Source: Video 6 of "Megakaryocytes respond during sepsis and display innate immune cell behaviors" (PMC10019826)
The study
Megakaryocytes are the precursors of platelets. The authors examine them in samples from sepsis patients and test in vitro how megakaryocytes respond to chemoattractants, bacteria and bacterial products.

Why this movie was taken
It is part of the microfluidic chemotaxis assays. Cells of the human megakaryoblastic line Meg-01 are loaded in a main channel; narrow side channels lead to circular chambers primed with a stimulus, here probably SDF1-α (the positive control), which diffuses out as a gradient. The view is one side channel, vertical, opening into a circular chamber at the top. Transmitted light is grey; blue is Hoechst (DNA). Single panel, 38 frames. The printed clock runs 00:00 to 02:28, probably hours:minutes (about 4 min per frame), although the caption says 8 h. No scale bar.

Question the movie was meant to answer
How do the position, shape and nucleus of a Meg-01 cell in a side channel change over time near a source of chemoattractant?

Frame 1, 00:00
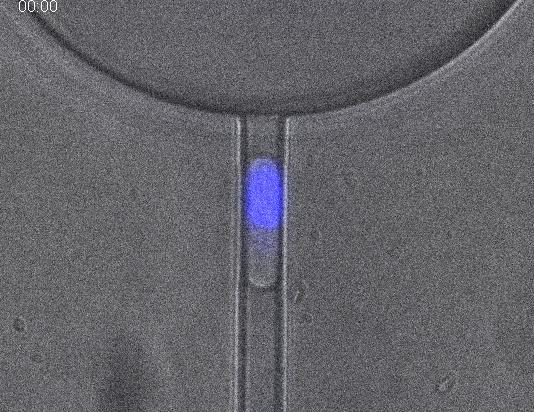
A single Meg-01 cell, a megakaryocyte-lineage cell standing in for the large polyploid precursors of platelets, is confined in a side channel close to a chamber probably loaded with SDF1-α. In the marrow, SDF1-α acts through the receptor CXCR4 and helps draw megakaryocytes toward sinusoidal vessels, where they release platelets. Such receptors typically direct actin assembly at the cell front and myosin contraction at the rear. In a tight channel the nucleus, the largest and stiffest organelle, must be carried along and often limits passage. The assay asks whether this cell moves up the gradient, and how its body and nucleus reshape as it does.

At the start the cell is already moulded into a plug with rounded ends, its front about a third of a cell length from the chamber mouth. The Hoechst-stained nucleus fills the width of the cell and over half its length, and it lies at the chamber-facing end with only a thin cap of cytoplasm ahead. Most cytoplasm trails behind, and the weaker Hoechst signal there may be a thinner or out-of-focus nuclear lobe. No broad protrusion is visible at either end. The cell presumably migrated in from the main channel, but one frame cannot show whether it is moving or which end leads.

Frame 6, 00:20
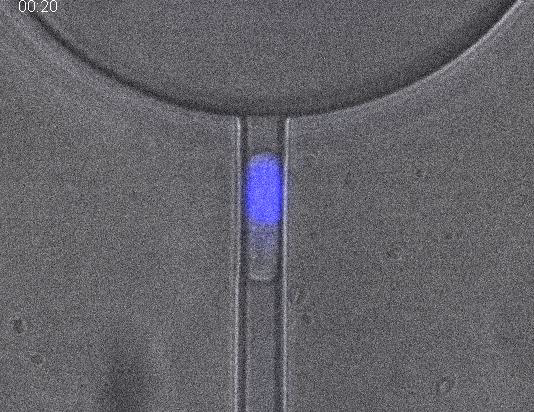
The Meg-01 cell is creeping toward the chamber, up the presumed SDF1-α gradient. In 20 minutes both its ends advance by only about a twentieth of a cell length relative to the fixed channel mouth, so the chamber-facing end is the one in front. The nucleus moves with the body, still just behind the front and with its shape unchanged, so nothing suggests it is lagging behind or being squeezed further.

The front keeps its smooth, blunt outline, while the rear edge goes from rounded to slanted around 00:12–00:16 and then nearly flat by 00:20. That probably reflects uneven release from the walls or local actomyosin contraction at the back. In other confined cells, rear contraction can push the nucleus and cytoplasm forward without a broad protrusion, which would fit here. Slow fluid flow could also push a cell that plugs its channel. The rear remodelling favours active movement, but directed chemotaxis is not shown by this small step alone.

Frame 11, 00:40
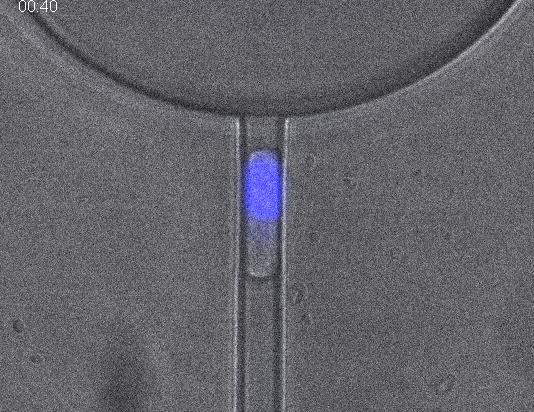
The Meg-01 cell keeps inching toward the chamber, but only by about a fortieth of its length in 20 minutes, a little over half its earlier pace. Its front remains a little over a quarter of a cell length short of the mouth. Front, rear and nucleus advance together and the cell keeps its length, so it is translating as a unit rather than stretching or shortening. The Hoechst-stained nucleus still fills the channel just behind the front with no new constriction, and the fainter signal behind it persists, still unexplained.

The flattened rear rounds up again early in the interval and stays rounded. The earlier change there was therefore temporary, which weakens it as evidence for sustained rear contraction, though a brief cortical contraction that relaxed remains possible. Friction from the wedged nucleus and body probably helps keep movement slow. The steady direction fits weak attraction to SDF1-α, but slow flow could produce the same drift.

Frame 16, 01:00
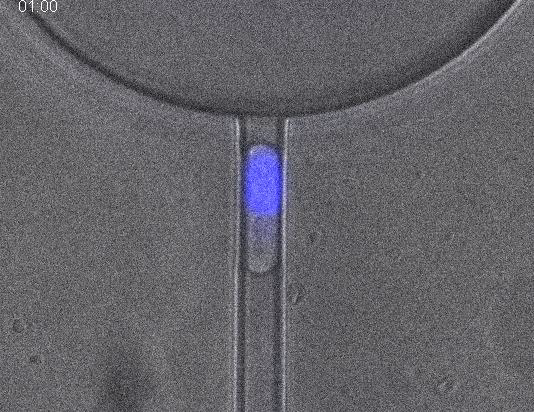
The Meg-01 cell continues its slow, steady creep toward the chamber, covering about a twentieth of its length in 20 minutes. This is close to its first pace, so the slight slowing suggested earlier was not the start of a stall. The gap ahead of the front is now just under a quarter of a cell length. The nucleus advances with the front and keeps its shape, and the fainter Hoechst signal moves with it, which fits material inside the cell that is attached to or close behind the nucleus.

The rear stays rounded throughout, so this progress does not need the flattening seen earlier. No bleb or broad protrusion appears at the front, and any cortical flow or water transport driving the cell would be invisible here. Amoeboid leukocytes also carry the nucleus forward, just behind the leading edge, so this arrangement is compatible with active migration. The steady pace fits both slow crawling up the presumed SDF1-α gradient and passive drift in weak flow.

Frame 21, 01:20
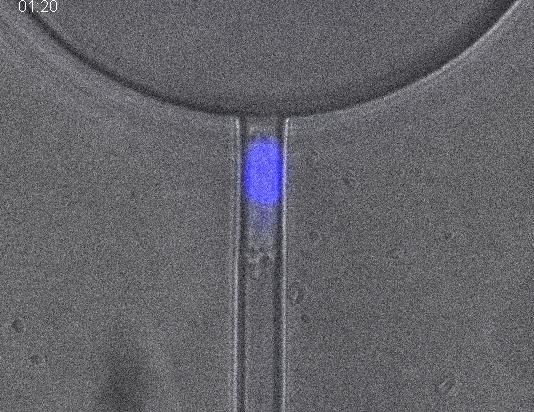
The Meg-01 cell abruptly reorganises its surface after another slow creep. Until 01:16 it advances by about a twenty-fifth of its length in 16 minutes, slightly faster than before, smooth and rounded at both ends; it was not stalling before the change. By 01:20 the rear has become a ragged cluster of small lumps trailing roughly where the old rear edge lay, and the smooth front outline has given way to faint, uneven material reaching toward the chamber mouth. The nucleus moves forward about as far in these four minutes as in the previous sixteen, with its size little changed; its displayed Hoechst signal is close to saturation, so modest brightening would not show.

One explanation is a burst of actomyosin contraction that forms blebs or leaves membrane behind while pushing the nucleus forward. Another is membrane damage, with the cell breaking down or shedding fragments. Megakaryocytes do shed platelet-like pieces, but nothing here identifies these lumps as such. The unfragmented nucleus argues against late apoptosis but not against lysis. A sudden change at both ends is hard to explain by steady drift alone; continued coordinated movement would favour active migration.

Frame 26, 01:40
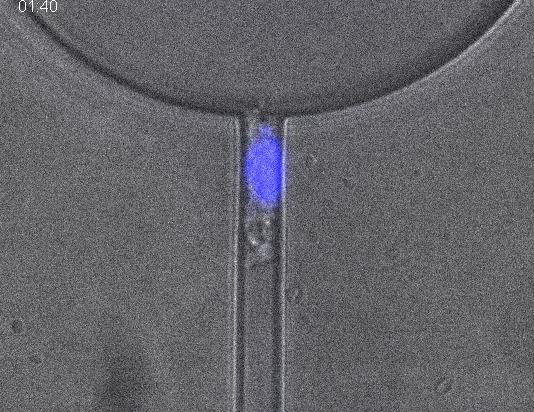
The Meg-01 cell has become highly dynamic, but this activity brings little net advance. Its front sends a small projection just into the chamber at 01:24, loses it by 01:28, and reaches past the mouth again by 01:40. The rear lumps rearrange in every frame while their trailing edge stays nearly in place. Such rapid reshaping fits blebbing, in which actomyosin pressure pushes out membrane, and makes simple lysis or inert debris less likely. Vigorous blebbing also occurs early in apoptosis, so migration is not the only reading.

The nucleus deforms too: its blunt block shortens at 01:24, tapers at the back on one side by 01:28, then becomes an oval. A small Hoechst-positive knob emerges at its front at 01:36 and is distinct by 01:40. It could be a lobe squeezed forward, a herniation or the start of fragmentation. The fainter rear signal fades as the nucleus reshapes, which favours an out-of-focus lobe that was drawn in.

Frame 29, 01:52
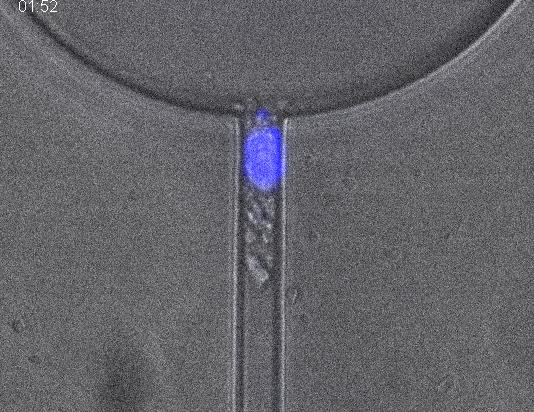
The Meg-01 cell's nucleus surges toward the chamber while the cytoplasm behind it pulls apart. Its centre advances by about a sixth of a nuclear length in 12 minutes, more than three times the early creep, and it shortens into a more compact block as its rear edge catches up. Between 01:44 and 01:48 the rear mass, which had just drawn in slightly, lengthens away from the chamber by roughly a third of a nuclear length, into a looser string of lumps. Meanwhile small lobes spread to both sides of the mouth, where the walls no longer confine them. Fluid flow in one direction would not readily produce all these movements; contractile pressure that drives the nucleus forward while the rear loses its connection probably could, as could violent blebbing at the start of breakup.

The Hoechst-positive knob is still joined to the nucleus at 01:48, and only at 01:52 does a narrow, dimmer gap set it off at the mouth. A thin chromatin bridge could still connect it, so a squeezed lobe remains possible, but a nuclear fragment carried into a bleb, as in apoptosis, is also plausible. Faint Hoechst signal is again visible among the rear lumps, so the earlier idea that it was all drawn into the nucleus is doubtful.

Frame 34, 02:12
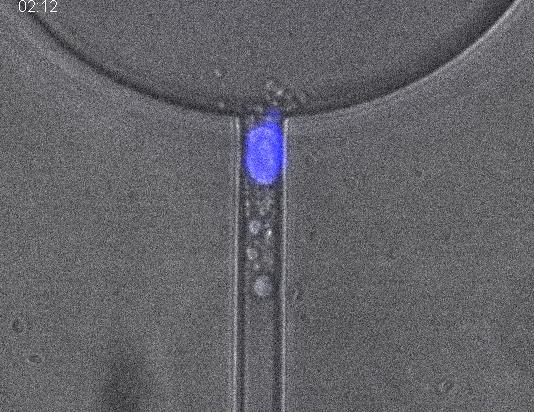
The Meg-01 cell is breaking into bodies on both sides of a nucleus that slows but has not yet stopped. The nucleus advances by about a twelfth of its length in 20 minutes, back to the pace of the early creep, while the rear bodies move the other way. These now look separate: the rearmost changes from an elongated piece at 01:52 to a detached-looking oval by 01:56 and a nearly round body by 02:04–02:08, drifting slightly away from the chamber. Such rounding is expected when membrane-bound pieces lose cortical tension or attachment to the cell, although thin tethers could go unseen. Small bodies also spread into the chamber from 01:56, one well clear of the mouth by 02:12.

The nucleus stays a smooth oval of unchanged length, without visible collapse. Its Hoechst-positive knob stays at the mouth, but dims, shifts sideways and now abuts the nucleus, so the earlier reading of it as a nearly separate fragment is less secure. Some rear bodies, including the rearmost, carry faint Hoechst signal, while those in the chamber show none detectable. DNA cargo does not decide between apoptotic bodies and platelet-like particles: in a companion movie, a Meg-01 cell breaks into round bodies of which only some are Hoechst-positive, apparently the cell whose apoptosis the authors describe as budding platelet-like particles.

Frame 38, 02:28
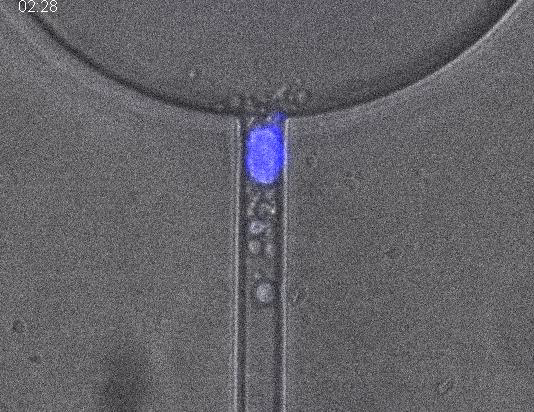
The Meg-01 cell's nucleus has now stalled just short of the chamber, while the pieces around it continue to separate. Over 16 minutes the main nucleus no longer advances and shrinks only slightly, with no sign of collapse into dense fragments. The rearmost sphere drifts about a tenth of a nuclear length farther away, while some bodies ahead of it regroup closer to the nucleus. That widening gap suggests the sphere is detached or only loosely tethered, and the opposed movements argue against simple flow. In the chamber, the small bodies change arrangement from frame to frame, as free or loosely tethered vesicles might.

The Hoechst-positive knob presses toward one corner of the mouth. It narrows and appears continuous with the nucleus at 02:24, then is partly set off again by a slight waist at 02:28. This favours a squeezed lobe or herniation over a free apoptotic fragment, without settling it. Without classic nuclear collapse, apoptosis remains unproven. Meg-01 cells release platelet-like particles in culture and bleb extensively as they mature toward that stage [PMC10728061], but no platelet marker identifies these bodies. The cell approached the presumed SDF1-α source, then fragmented without its main nucleus entering the chamber.

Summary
A Meg-01 cell confined near a chemoattractant source should read the gradient through its receptors, for SDF1-α probably CXCR4, and use actin and myosin to carry its large nucleus through the channel. From 00:00 to 01:16 the cell crept toward the chamber as a smooth plug with its nucleus just behind the front, covering about 15% of its length. Its rear flattened briefly around 00:20, then rounded again.

By 01:20 the surface broke into lumps at both ends. From 01:24 to 01:40 these rearranged in every frame, as in vigorous blebbing, and a Hoechst-positive knob emerged from the nuclear front. Between 01:40 and 01:52 the nucleus moved forward more than three times as fast as during the creep, while lobes spread at the mouth and the rear mass lengthened backward. By 02:08 the rearmost piece had rounded into a separate-looking body. The nucleus slowed and by 02:12 had stopped just inside the channel; at 02:28 it was about a seventh shorter than at the start. The cell probably fragmented, by apoptosis, damage or a shedding process that the movie cannot distinguish. If this is the recording captioned Video 6, the authors read it as budding of platelet-like particles.

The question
The movie answers this clearly for position and shape, partly for the nucleus, and not at all for cause. The cell body moved slowly toward the chamber without stretching (00:00, 00:40), then became ragged (01:20) and broke into lobes and round bodies on both sides of the nucleus (01:52, 02:28). Movement did not end when the surface changed: the nucleus travelled farther between 01:16 and 02:12 than in the whole creep before it, shortened from a blunt block to an oval, pushed out a small knob, and only then stopped at the mouth. Whether that knob is a squeezed lobe or a fragment is unresolved. Attraction to SDF1-α is not shown: this is one cell, without a gradient-free control or flow tracer, and the stimulus itself is uncertain.

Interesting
First, the cell changed from smooth creep to blebbing within about four minutes (01:16–01:20), before its front reached the mouth, and its nucleus then sped up while the rear fell back. This could be a contractile burst, the onset of apoptosis or membrane damage. I am confident of the switch but not of its cause. Annexin V, a caspase-3 reporter and a membrane-impermeant DNA dye, with and without caspase or ROCK inhibitors, would separate these, as would a low-light control for Hoechst phototoxicity.

Second, the nucleus put out a Hoechst-positive knob at its leading end (01:36–01:40) that was set off by a dimmer gap at 01:52, looked continuous with it at 02:24 and was slightly set off again at 02:28. It may be a lobe or a herniation through a ruptured envelope; I am moderately confident that it is nuclear. Lamin labelling, an NLS reporter and cGAS would test for rupture.

Third, round bodies formed at both ends; some behind the nucleus carry faint Hoechst signal, while those in the chamber show none detectable. They could be apoptotic bodies or platelet-like particles, and DNA cargo does not separate the two: in a companion movie another Meg-01 cell breaks into a similar mixture of Hoechst-positive and Hoechst-negative bodies. There most of the nuclear signal disperses, whereas here the main nucleus stays whole. CD41, tubulin and confocal DNA imaging would help.

